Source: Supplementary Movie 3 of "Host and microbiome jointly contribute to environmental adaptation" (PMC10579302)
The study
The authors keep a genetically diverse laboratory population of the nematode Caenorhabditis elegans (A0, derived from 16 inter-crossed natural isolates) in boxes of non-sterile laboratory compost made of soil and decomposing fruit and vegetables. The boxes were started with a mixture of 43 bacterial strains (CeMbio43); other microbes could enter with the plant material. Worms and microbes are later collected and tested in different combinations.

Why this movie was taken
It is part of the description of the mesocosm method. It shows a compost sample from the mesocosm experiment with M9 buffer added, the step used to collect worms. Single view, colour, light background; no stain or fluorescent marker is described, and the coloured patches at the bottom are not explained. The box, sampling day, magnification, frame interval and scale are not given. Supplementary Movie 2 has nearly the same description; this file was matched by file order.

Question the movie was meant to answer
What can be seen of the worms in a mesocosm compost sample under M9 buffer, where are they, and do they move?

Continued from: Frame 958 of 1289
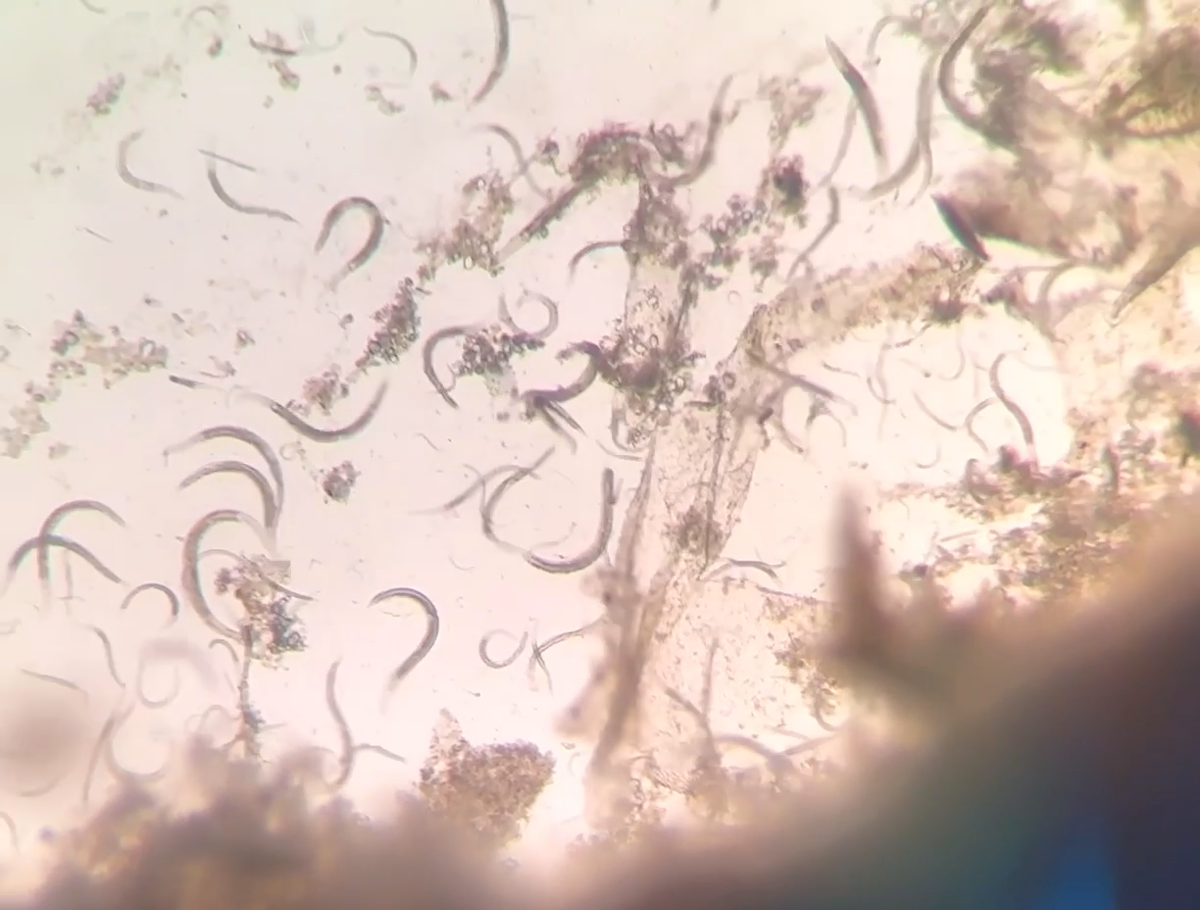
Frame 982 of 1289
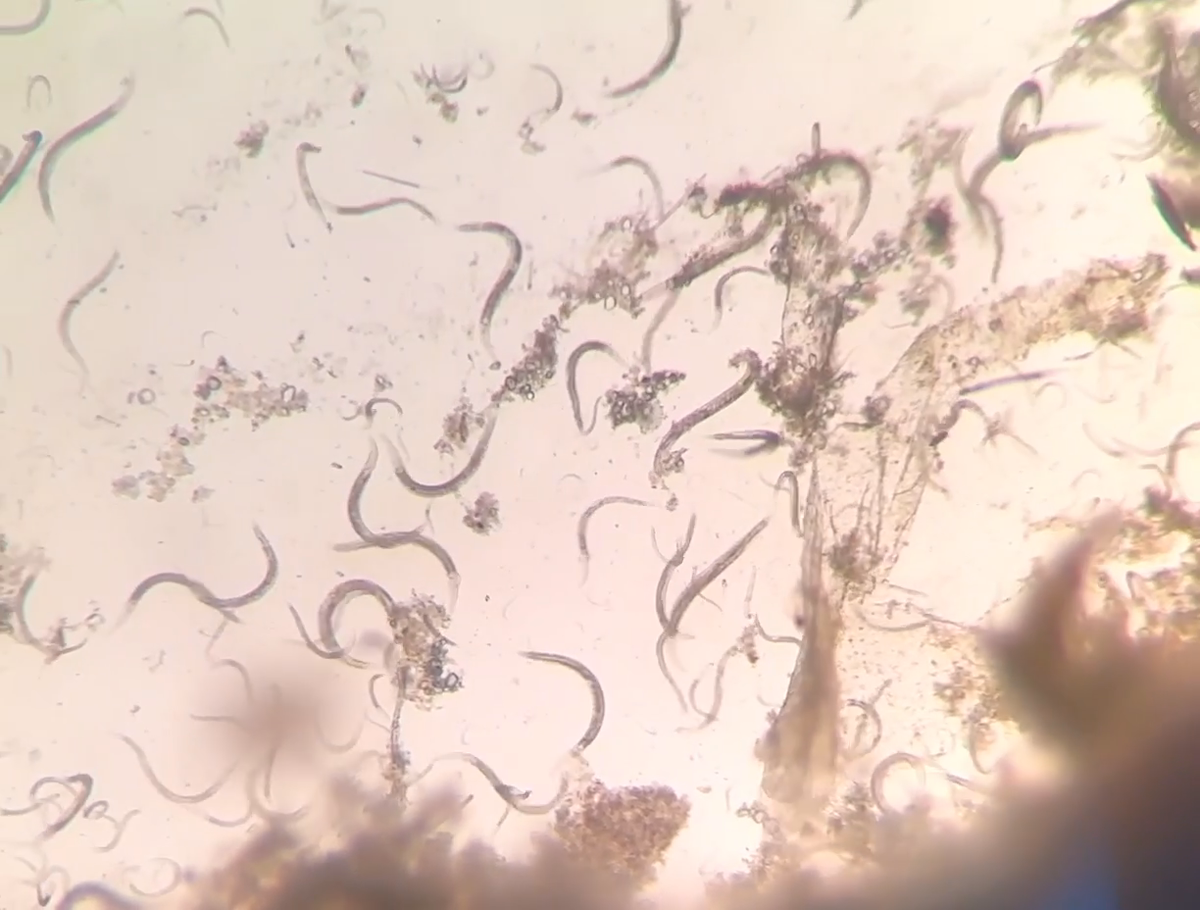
The free swimmers complete whole beats here, and most return close to the posture they started from. The large worm in open buffer beyond the debris tuft curves one way, reverses by about eight frames and is back to its first curve by 24; the worm hanging from the debris chain goes from U to arch to U on much the same schedule. That agrees with the earlier estimates and is about 1.25 beats per second if the movie runs at 30 frames per second. Healthy adult C. elegans are reported to make over four side-to-side thrashes per second, or two full beats [PMC2729753], so either these worms are slower or the true frame rate is higher.

The touching pair moves together through another stroke, from nested arches to nested Us, strengthening the case for contact coupling. They then take different shapes, so any coupling is loose.

The worm that uncoiled recovers slowly: it opens into a hook but stays bent mainly to the same side while its neighbours beat. Its motor rhythm is probably still biased after the turn, though rolling remains possible. Near the upper compost, another large worm goes from rod to tight hook, perhaps entering a similar bend, but a second worm overlaps it.

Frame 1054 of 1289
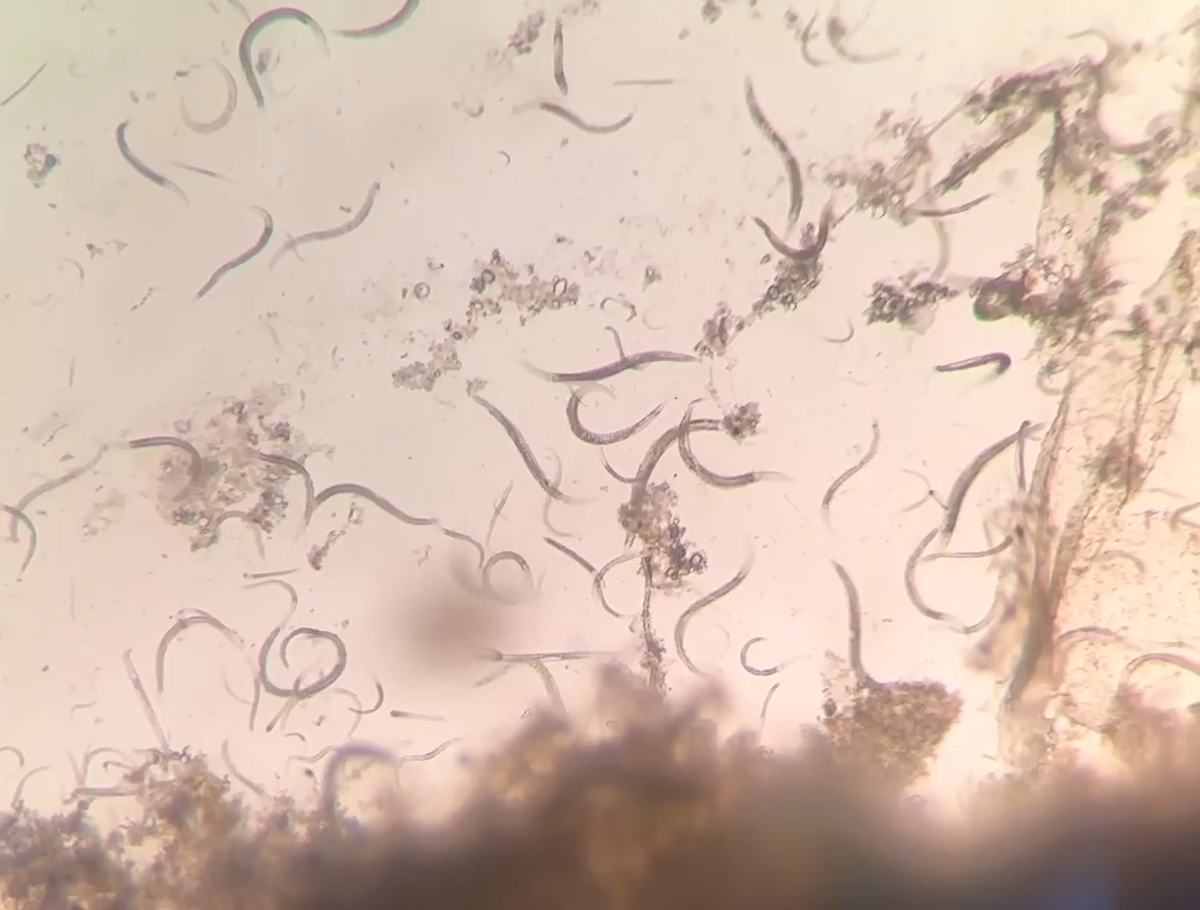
Neighbouring worms are in different motor states here: some keep beating while one stays bent to one side. The worm rooted in the granular clump reverses its curve about every 12 frames at first, matching the earlier estimate of about 24 frames per beat. It then keeps one bend longer before resuming, and its end never leaves the clump. Beside it, a thick worm with one end at the plant strip holds a shallow curve for about 50 frames and straightens only slightly. It may be resting or restrained by contact, since C. elegans can alternate swimming with quiescence.

At the dark knot of debris, a long worm shortens to a dark, blunt stub. It may be withdrawing into the debris, but it could also be turning end-on. The hooked worm below it passes through an S and hooks again with little travel.

More worms curve around a loose clump sliding into view, extending the association between worms and compost.

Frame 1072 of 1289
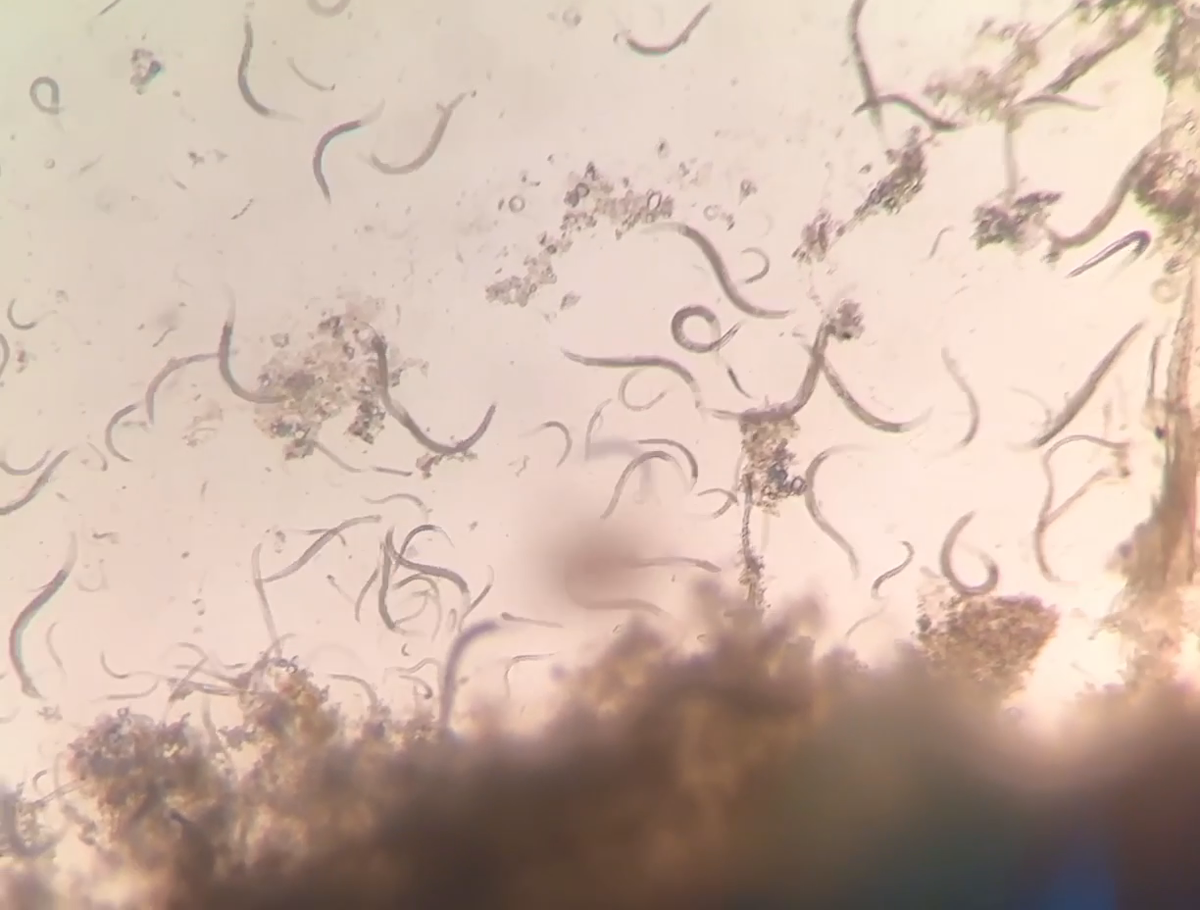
Two worms that seemed tied to debris turn out to be freer than they looked. The worm rooted in the granular clump first bends near its base, then curls its buried end up and out into a J, so it now lies above the particles. Its own contraction probably lifted that end out. At the dark knot, the blunt stub opens through a hook into a long curved worm, so it was probably turned end-on or coiled, not withdrawing into debris.

In open buffer, one of two touching large worms tightens from a U into a closed loop, while its neighbour bends and slides past it. The contact may have prompted the turn, but both could be coincidental. The large ring nearer the compost breaks into several crossing bodies, so it was overlapping worms.

The thick worm by the plant strip still barely bends, which fits rest or restraint.

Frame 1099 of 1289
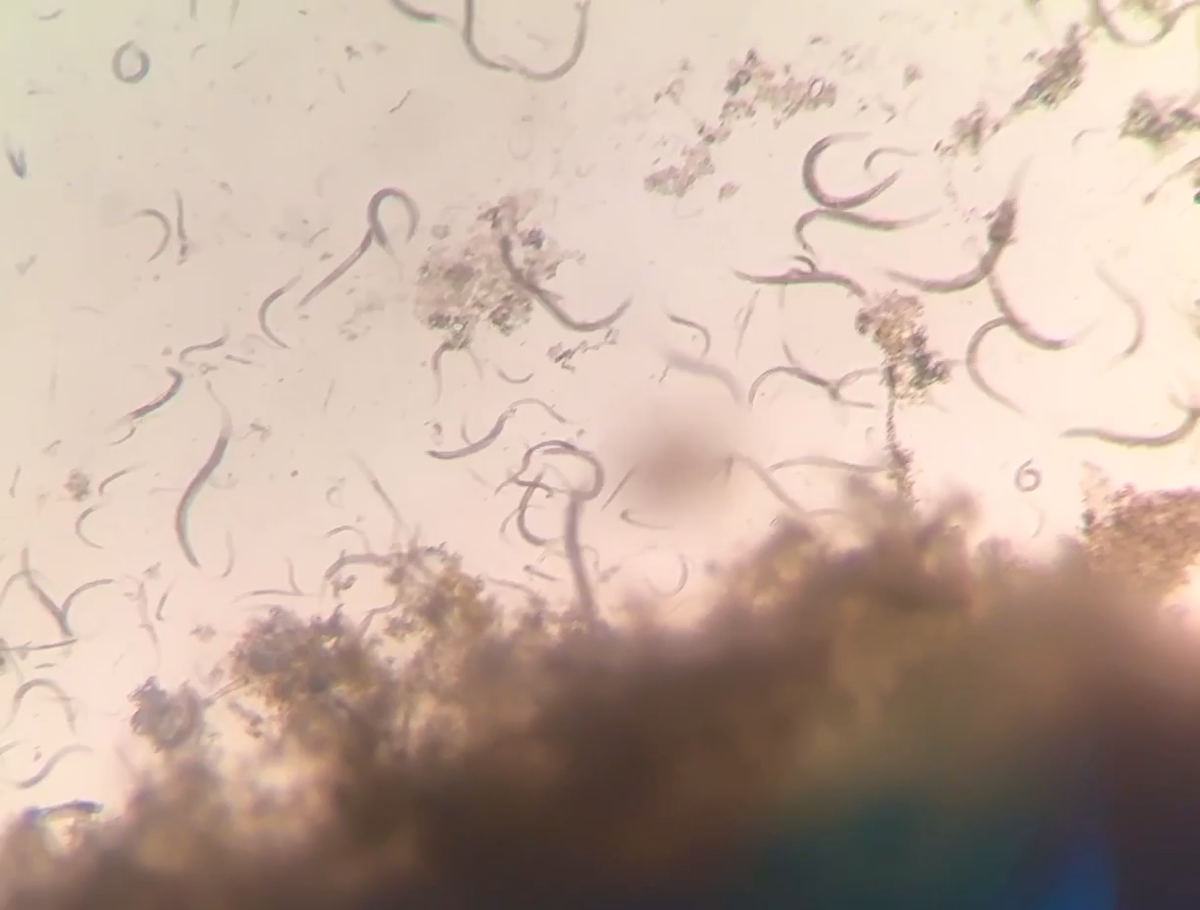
The worm that freed itself from the granular clump now swims clear of it. Its deep C opens into a U, flips to an arch and returns to a shallow U within about 18 frames, close to the earlier free-swimming estimates. Yet it ends only a fraction of a body length from the clump, so resuming full beats has so far bought little travel.

The looped worm in open buffer stays closed for roughly 18 frames and then unwinds into a hook-like S, so its coil was temporary too. The small worm beside the released swimmer, probably a larva, does the reverse: it goes from an S to a hook and then a tight spiral, still closed at the end. Such coiling suggests sustained contraction along one side, perhaps a deep turn, in a small animal as well as large ones.

At the pale debris cluster, a large worm flips from U to arch and curls into a loop at the cluster's edge, its formerly hidden end probably lifted out.

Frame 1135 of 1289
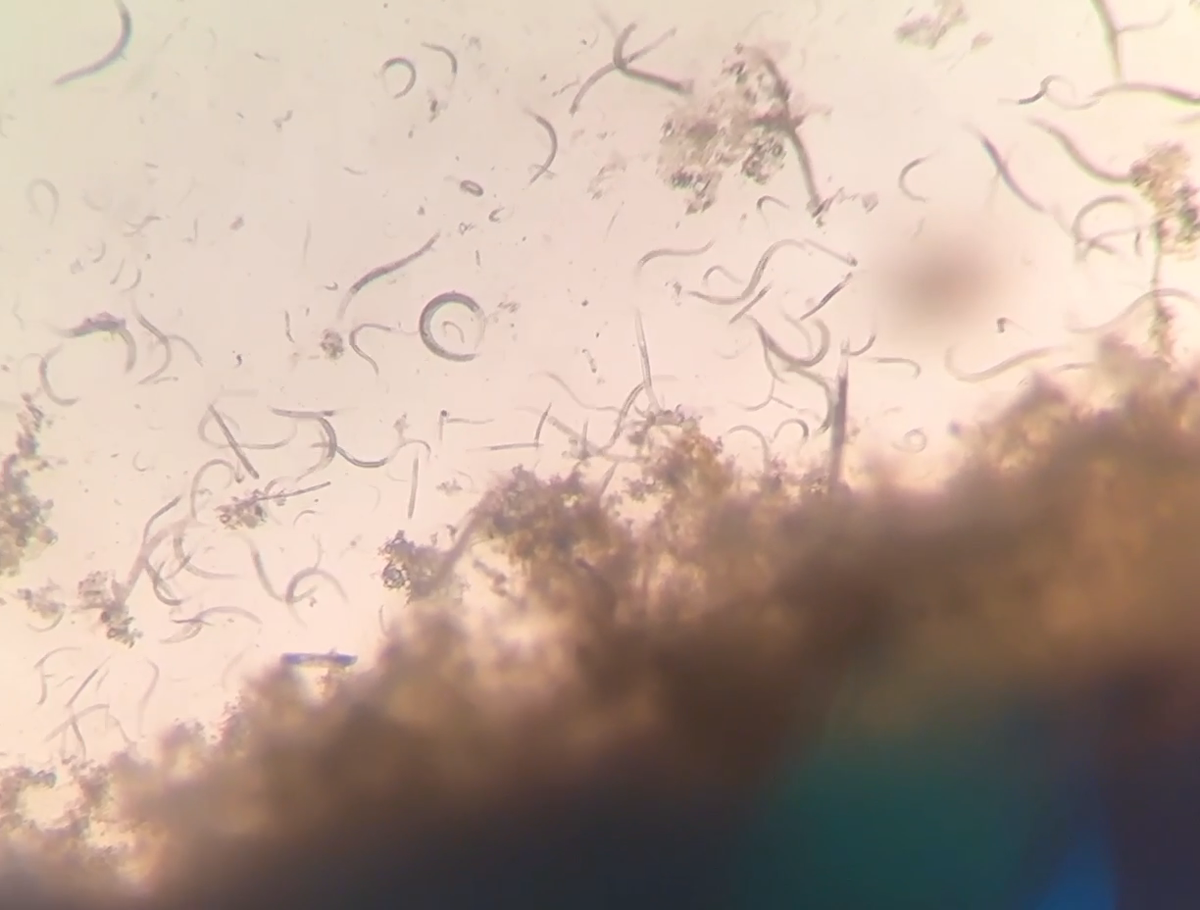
A large free swimmer misses a stroke and coils, one side of its body staying shortened instead of relaxing. It first beats normally, going from a shallow S into an arch and then reversing to the opposite C. At the point where it should reverse again, the C tightens instead until it is almost a ring. From the reversal the tightening takes about 20 frames, clearly longer than its own half-beat of about 12, so it looks more like a sustained turn than one swimming stroke. In other work, swimming C. elegans sometimes stop and curl into an O or a 6 [PMC4102393], which this resembles. The coil has not opened yet, and rolling could contribute.

Other worms keep beating. The one lodged in the pale cluster arches, bows the opposite way and then straightens, its middle still among particles. The worm that had unwound from its loop flexes beside the same cluster and ends crossed with another body.

At the compost edge, a thick upright body with a pale, tapered tip only tilts, remaining straight while the bending worms at its top separate from it. It was bent over to one side shortly before this interval, so it is probably a worm that is pausing or bending toward or away from the viewer.

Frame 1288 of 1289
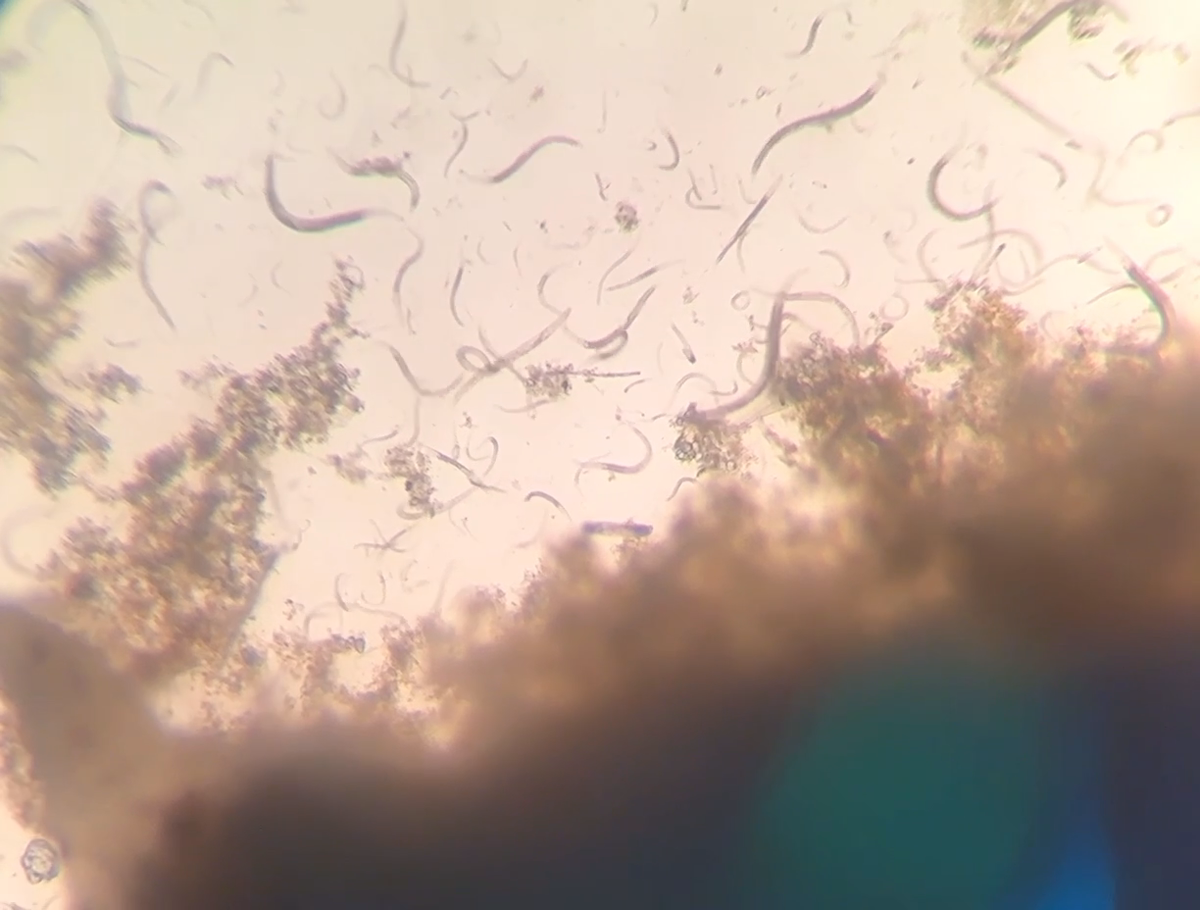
The coiled swimmer relaxes and goes back to open bends: its ring is still closed about 26 frames later, then opens into a broad C and a J before becoming a shallow S. The sustained coil was therefore temporary, as in the others, and fits a deep turn or a swimming curl, although rolling remains possible. Afterwards it cycles between S and J, and the same S returns about every 27 frames, one full beat, so its rhythm has resumed.

The thick upright worm at the compost edge stays straight at first and then bends again with its base in the compost, so it had paused or was seen edge-on rather than being dead. The worm bridging two debris clumps arches, forms an S and finally raises one end into the buffer, probably pulling it free by its own contraction.

Small worms, probably larvae, still change posture between the compost outgrowths. To the end, worms of all sizes remain active in buffer and debris, without clear collective dispersal.

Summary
This compost sample holds a living nematode population in which worms of very different sizes, probably larvae and adults, swim around and inside decaying material. Body-wall muscle drives the swimming: bends reverse from side to side while nearby debris stays put (by frame 163), and each bend travels along the body (frames 649–679), probably from the head. Most followed swimmers need about 24–30 frames for a full beat (frames 748–1288). Real time is unknown; at an assumed 30 frames per second this is 1–1.25 beats per second, below the roughly two implied for healthy adult C. elegans [PMC2729753].

Between frames 163 and 649 some swimmers left debris and others returned. Anchored worms beat with little travel, but one curled down and apparently shifted its base along the compost edge (478–532). As the sample slid past (from about frame 660), worms appeared in new stretches of compost. Some strands that looked like plant fibre bent actively inside debris (763–826), and pools between plant strips held swimmers (883–943). Several worms stayed coiled longer than a normal half-beat and then reopened (853–1168). At least one worm curled its buried end out of a clump and swam clear (1060–1099). Activity continued to the end without clear collective dispersal.

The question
The movie answers it partly. It clearly shows that many worms are alive and moving: opposite bends appear within a few frames at 649–679 and 958–982. Worms lie in open buffer, along compost edges (frames 1 and 1288), within debris (763–826) and in pools between plant pieces (883–982). Their size range suggests larvae and adults.

It does not establish species, stage, sex or number, since the compost was non-sterile and no marker was used. Nor does it show feeding, reproduction or where worms lived before M9 was added, because buffer may have moved them, and the thick compost hides any worms deeper inside. A few straight bodies never bent and could be fibres or inactive worms. Supplementary Movie 2 appears to show the same piece of compost, so it is not an independent sample.

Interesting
First, several worms stay coiled for about 20–45 frames while neighbours keep beating (853–871, 910–955, 1066–1090, 1132–1160). One was followed through a normal beat before it failed to reverse and curled up (1099–1135), and it later beat regularly again. These may be deep turns that reorient the animal, or the curling reported for swimming C. elegans [PMC4102393]. I am fairly sure the coils are sustained, but unsure of the cause, since contact or rolling could contribute. Timed, higher-magnification tracking in clean M9, with and without compost particles, would test this.

Second, two touching worms stroke together through successive bends (946–973) before taking different shapes, while close neighbours elsewhere beat in opposition (817–826). Contact, more than shared fluid, may loosely couple their rhythms. Confidence is low, with so few strokes. Phase could be measured in isolated pairs at controlled spacing.

Third, embedded worms flex repeatedly among particles (763–826), one shifts its anchorage (478–532) and one lifts its buried end out (1060–1072). Such movement may mix microbes through compost and let worms leave debris unaided. The flexing is clear; microbial transport is a guess. Labelled bacteria in compost with mobile, paralysed or no worms would test it.

